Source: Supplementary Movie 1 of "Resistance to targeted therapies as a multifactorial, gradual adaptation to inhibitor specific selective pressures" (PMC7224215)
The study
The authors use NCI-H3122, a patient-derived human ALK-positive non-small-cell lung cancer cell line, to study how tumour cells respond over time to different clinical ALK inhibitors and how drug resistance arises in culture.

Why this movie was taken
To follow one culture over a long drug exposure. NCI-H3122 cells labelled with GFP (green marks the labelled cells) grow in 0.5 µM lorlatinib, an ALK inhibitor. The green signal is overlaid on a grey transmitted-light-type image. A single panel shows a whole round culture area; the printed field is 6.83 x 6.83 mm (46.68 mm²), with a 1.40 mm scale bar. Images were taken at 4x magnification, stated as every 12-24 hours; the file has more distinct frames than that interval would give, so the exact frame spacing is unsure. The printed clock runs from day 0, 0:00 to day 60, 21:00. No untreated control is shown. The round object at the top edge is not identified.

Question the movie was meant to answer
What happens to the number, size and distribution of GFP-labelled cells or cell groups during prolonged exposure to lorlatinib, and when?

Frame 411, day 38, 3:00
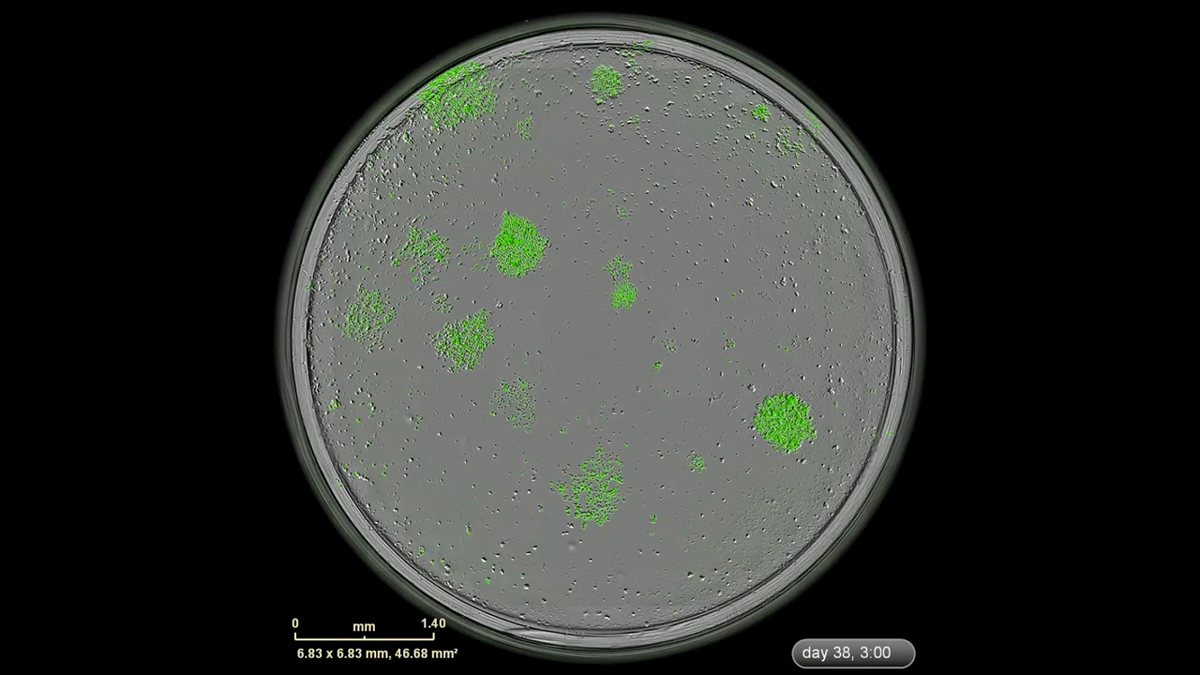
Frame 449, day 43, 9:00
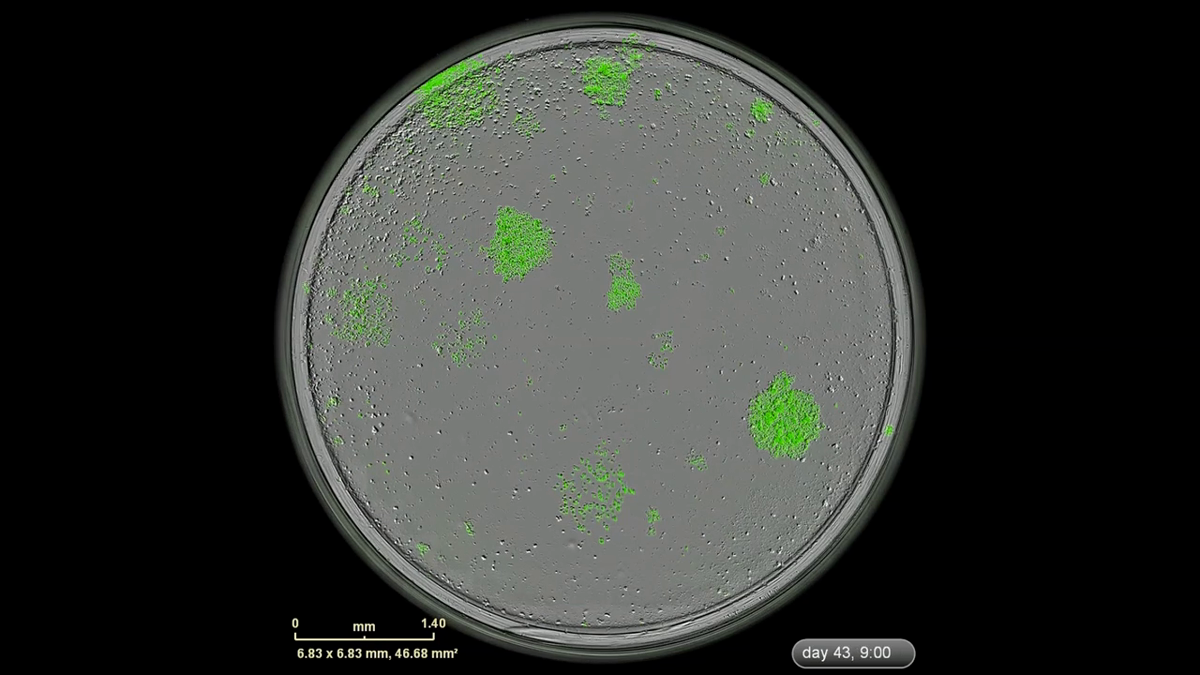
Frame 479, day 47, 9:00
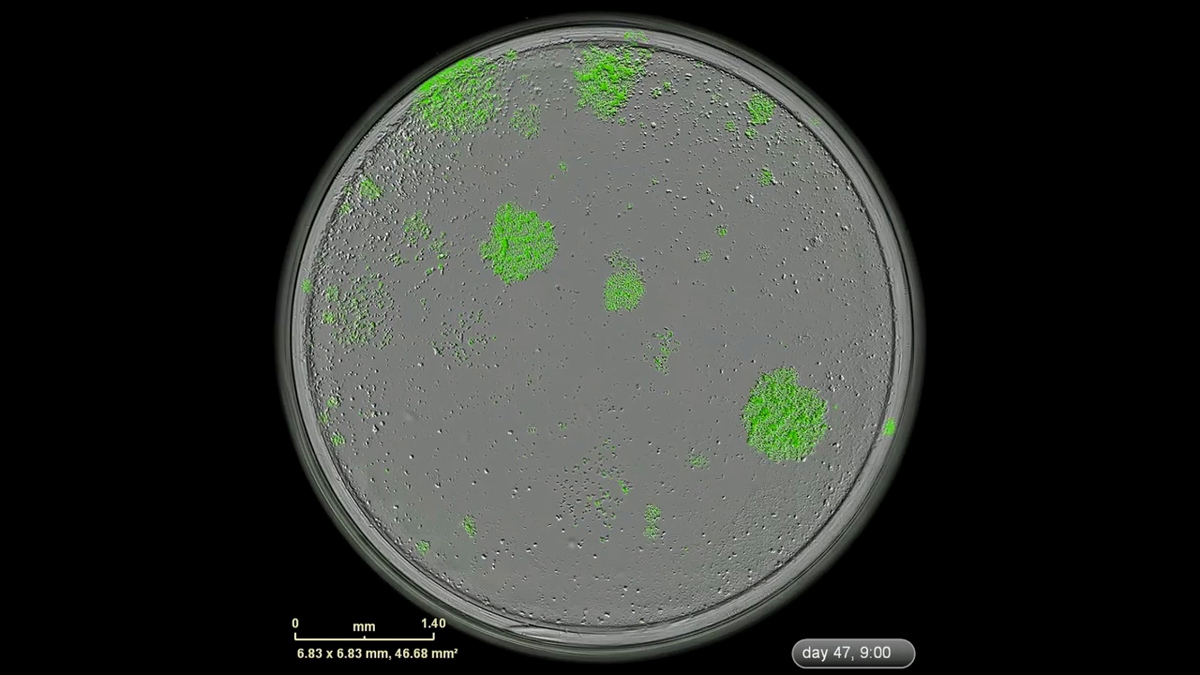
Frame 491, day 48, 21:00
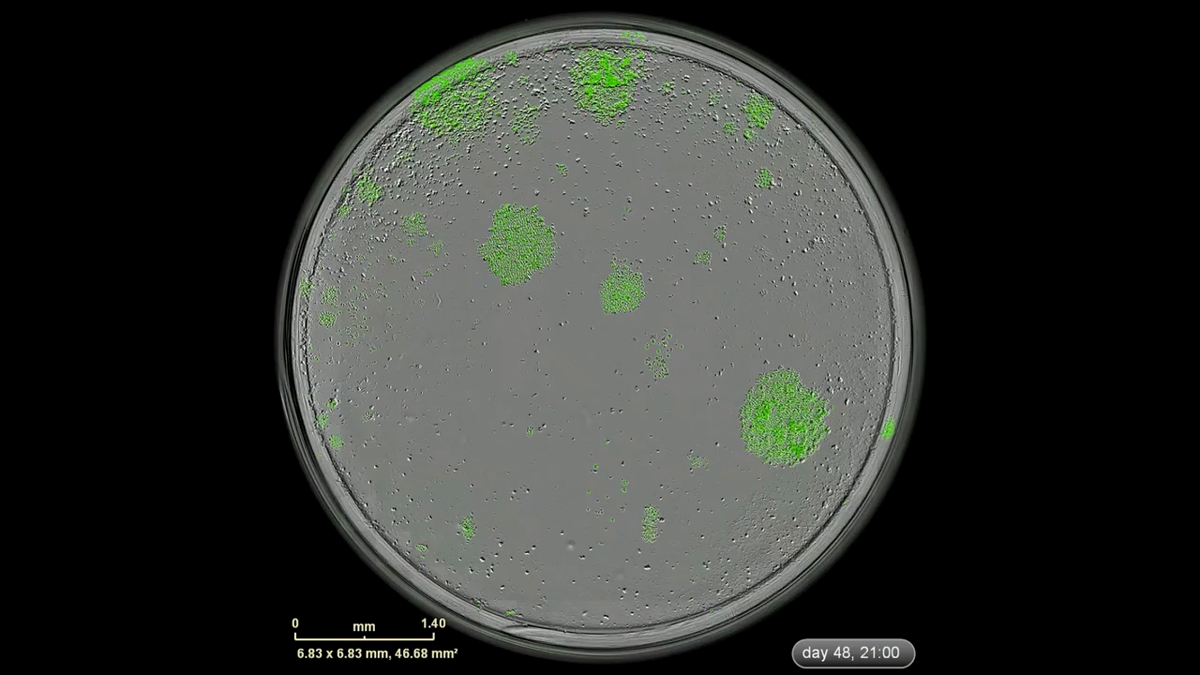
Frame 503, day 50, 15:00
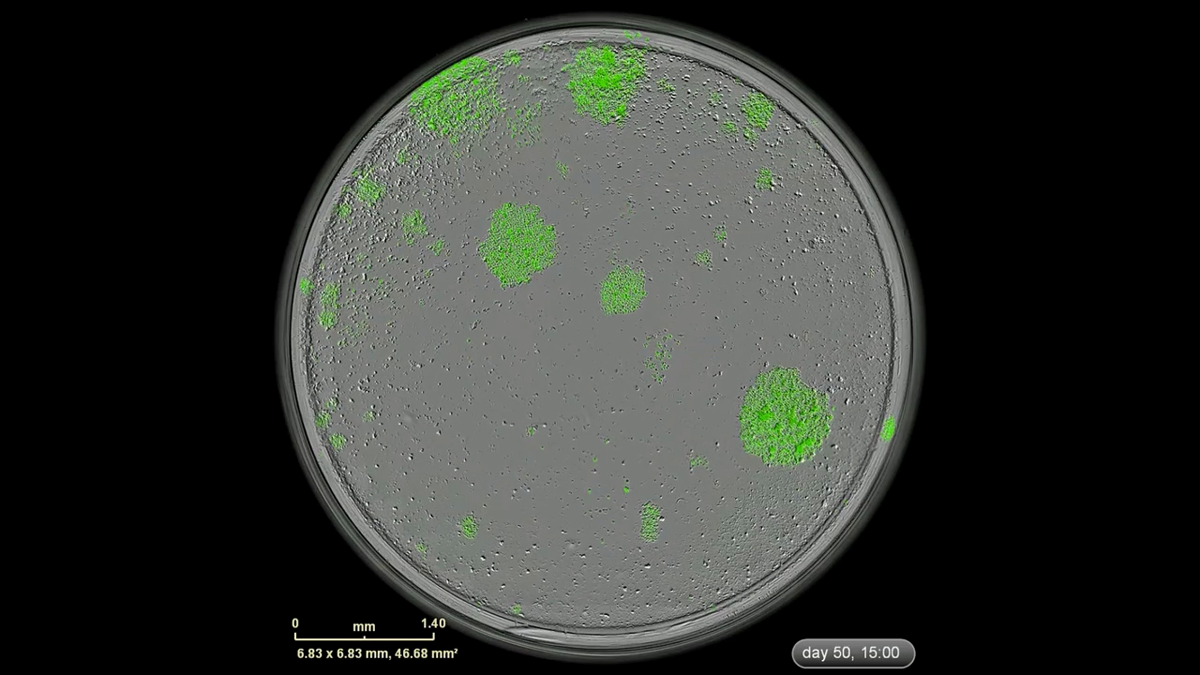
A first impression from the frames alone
A collapsed lorlatinib-tolerant colony appears to relapse from foci within its own footprint. Seen: the outer rosette is a broad loose colony around day 38, thins to scattered labelled cells by day 43, then leaves two small foci near its old upper and lower parts by about day 48. Both foci enlarge gradually in place and nearly merge by day 60; the upper one becomes a substantial, denser colony. The notes report the thinning and later 'left' growth but do not connect them. Inference: a few cells in a failing clone may have differed in survival or adhesion, giving a second round of selection within one colony. Arrival of displaced cells from elsewhere is the main alternative.

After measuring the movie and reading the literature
One failing drug-treated colony kept a growing edge
In one dish of lung cancer cells kept in lorlatinib, one loose colony lost most of its cells between about days 39 and 49, but a patch at its upper edge kept growing outward and rebuilt a colony about as large as the old one; this was clear in only 1 of 12 failing cell groups.

The cause proposed by the first reader, a second round of selection inside one clone, is untested here: it needs lineage marks and tests of drug sensitivity and adhesion. The one measurable prediction, faster growth of the survivors, came out against it. What follows is what is seen.

In 0.5 µM lorlatinib, GFP-labelled NCI-H3122 cells form loose colonies, and many later fail. By a fixed rule, 12 cell groups in this dish collapse. Regrowth from inside the old outline is clear in 1 of 12, ambiguous in 1, unreadable in 4 because neighbours spread over the site, and absent in 6.

The clear case is the rosette left of a fast-growing colony. Outside two patches, green coverage of its outline fell from 0.61 to 0.01 by day 49, in part through two abrupt losses that look like medium changes. Grey texture also fell about threefold but not to background, so cells were lost while some debris or unlabelled cells stayed. The lower patch, wholly inside the old outline, shrank and then doubled to 0.04 mm². The upper one grew from 0.09 to 0.25 mm² by day 61, about the size of the original colony.

Followed backwards, the upper patch is the rosette's own upper rim, moving outward at roughly 8-16 µm per day from day 27 to day 61. Both patches join the rosette in space and time at every threshold tried, though that test is permissive in crowded areas. So the upper patch is a surviving sector more than a relapse, and only about half of it lies inside the old outline.

Much limits this. Late foci arise in many places, and two of eighteen in failed outlines is no more than chance could give (P = 0.17). At matched size the survivor grew no faster than its parent. Separate labelled clumps sat at the rosette's upper side in weeks two to four, so it may not be one clone. Chance survival, space at the rim or uneven shear could each spare a patch. At 10 µm per pixel, single cells cannot be followed securely.

The source paper cites the movie only for delayed robust growth; no colony collapse was found in the text searched, Figs 1-3, Supplementary Figs 3-4 or the second movie. The nearest opened work shows unequal colony fates within clonal PC9 sublines, mostly explained by random birth and death. What is left as new is one rim sector outlasting its colony.

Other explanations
1. Cells displaced from elsewhere settled in the footprint at a medium change: about 8%. For: 2 of 18 late foci fall in collapsed footprints against 0.8 by random rotation, P = 0.17, so counts alone do not exclude coincidence. Against: position continuity.
2. The upper focus comes from an independent neighbour that touched the rosette: about 20%. For: separate green clumps at about (413,242), (410,225) and (420,215) during days 9-27, and a bright spot joins A's upper rim at about frames 315-324. Against: (413,242) faded by about frame 225; (410,225) vanished at frames 384-386; the (420,215) remnant stayed a faint, separate, static dot to frames 444-445.
3. Detachment by shear at medium change rather than drug death: a likely contributor. For: step losses. Against as sole cause: thinning before and between steps. Medium changes are inferred from the pictures; the paper text read gives no schedule.
4. GFP loss in cells that remain: small part. For: the group at (697,462) loses green while grey cells stay visible, and residual texture remains in A. Against: texture in A's failed part falls about threefold.
5. Display scaling, focus or drift: under 3%; frame 490 is defocused but the loss persists in later sharp frames.

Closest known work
PMC8195356 (opened), nearest: follows single-cell-derived PC9 colonies in erlotinib; net growth varies among colonies of clonal sublines, and for most sublines a random birth-death model explains it. Same: unequal fates under inhibitor without a heritable change. What is left as new: a rim sector seen in place outlasting its colony, in ALK-positive cells in lorlatinib, n = 1.
PMC7224215 (source, opened): same movie; proposes gradual adaptation with heterogeneity; no mention found of colony collapse or surviving sectors.
PMC4762880 (opened): one PC9 clone gave many resistant colonies after weeks in drug. Same: divergence among descendants of one cell. Differs: survivors isolated, not followed in place.
PMC13162433 (not opened; abstract opening): barcodes and spatial organization of melanoma clones during therapy; not shown there to be a live colony record.
PMC9537441 (not opened): clones pre-existing or emerging from persisters drive resistance.

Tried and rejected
My earlier count of five control rosettes was hand-picked; a fixed rule gives 12 failing groups, of which only 6 are clean negatives. (366,400) as a second example: a small colony at about (369,416) grows from about frame 492 at the lower edge of a sparse scatter of cells; too loose to call a collapsed colony, so left ambiguous. Rosette B: its foci at (333,293) and (330,318) are already outside its edge at frame 434, and the merged focus overlaps day-38 colonies by 9%; its end coverage is spread from neighbours. (475,254) is overgrown by the fast colony. Frame-to-frame image correlation was too noisy at suspected medium changes (0.14-0.36 at frames 490-492, median 0.61-0.67). A 2-px arrival test had no null and was replaced by a 1-px test. Unrestricted region areas fused after ~day 55. The upper-lower area split in a check is by a fixed line, so late values are approximate. Enrichment of late foci in footprints: P = 0.17; that test used a hand-picked list of footprints and foci.

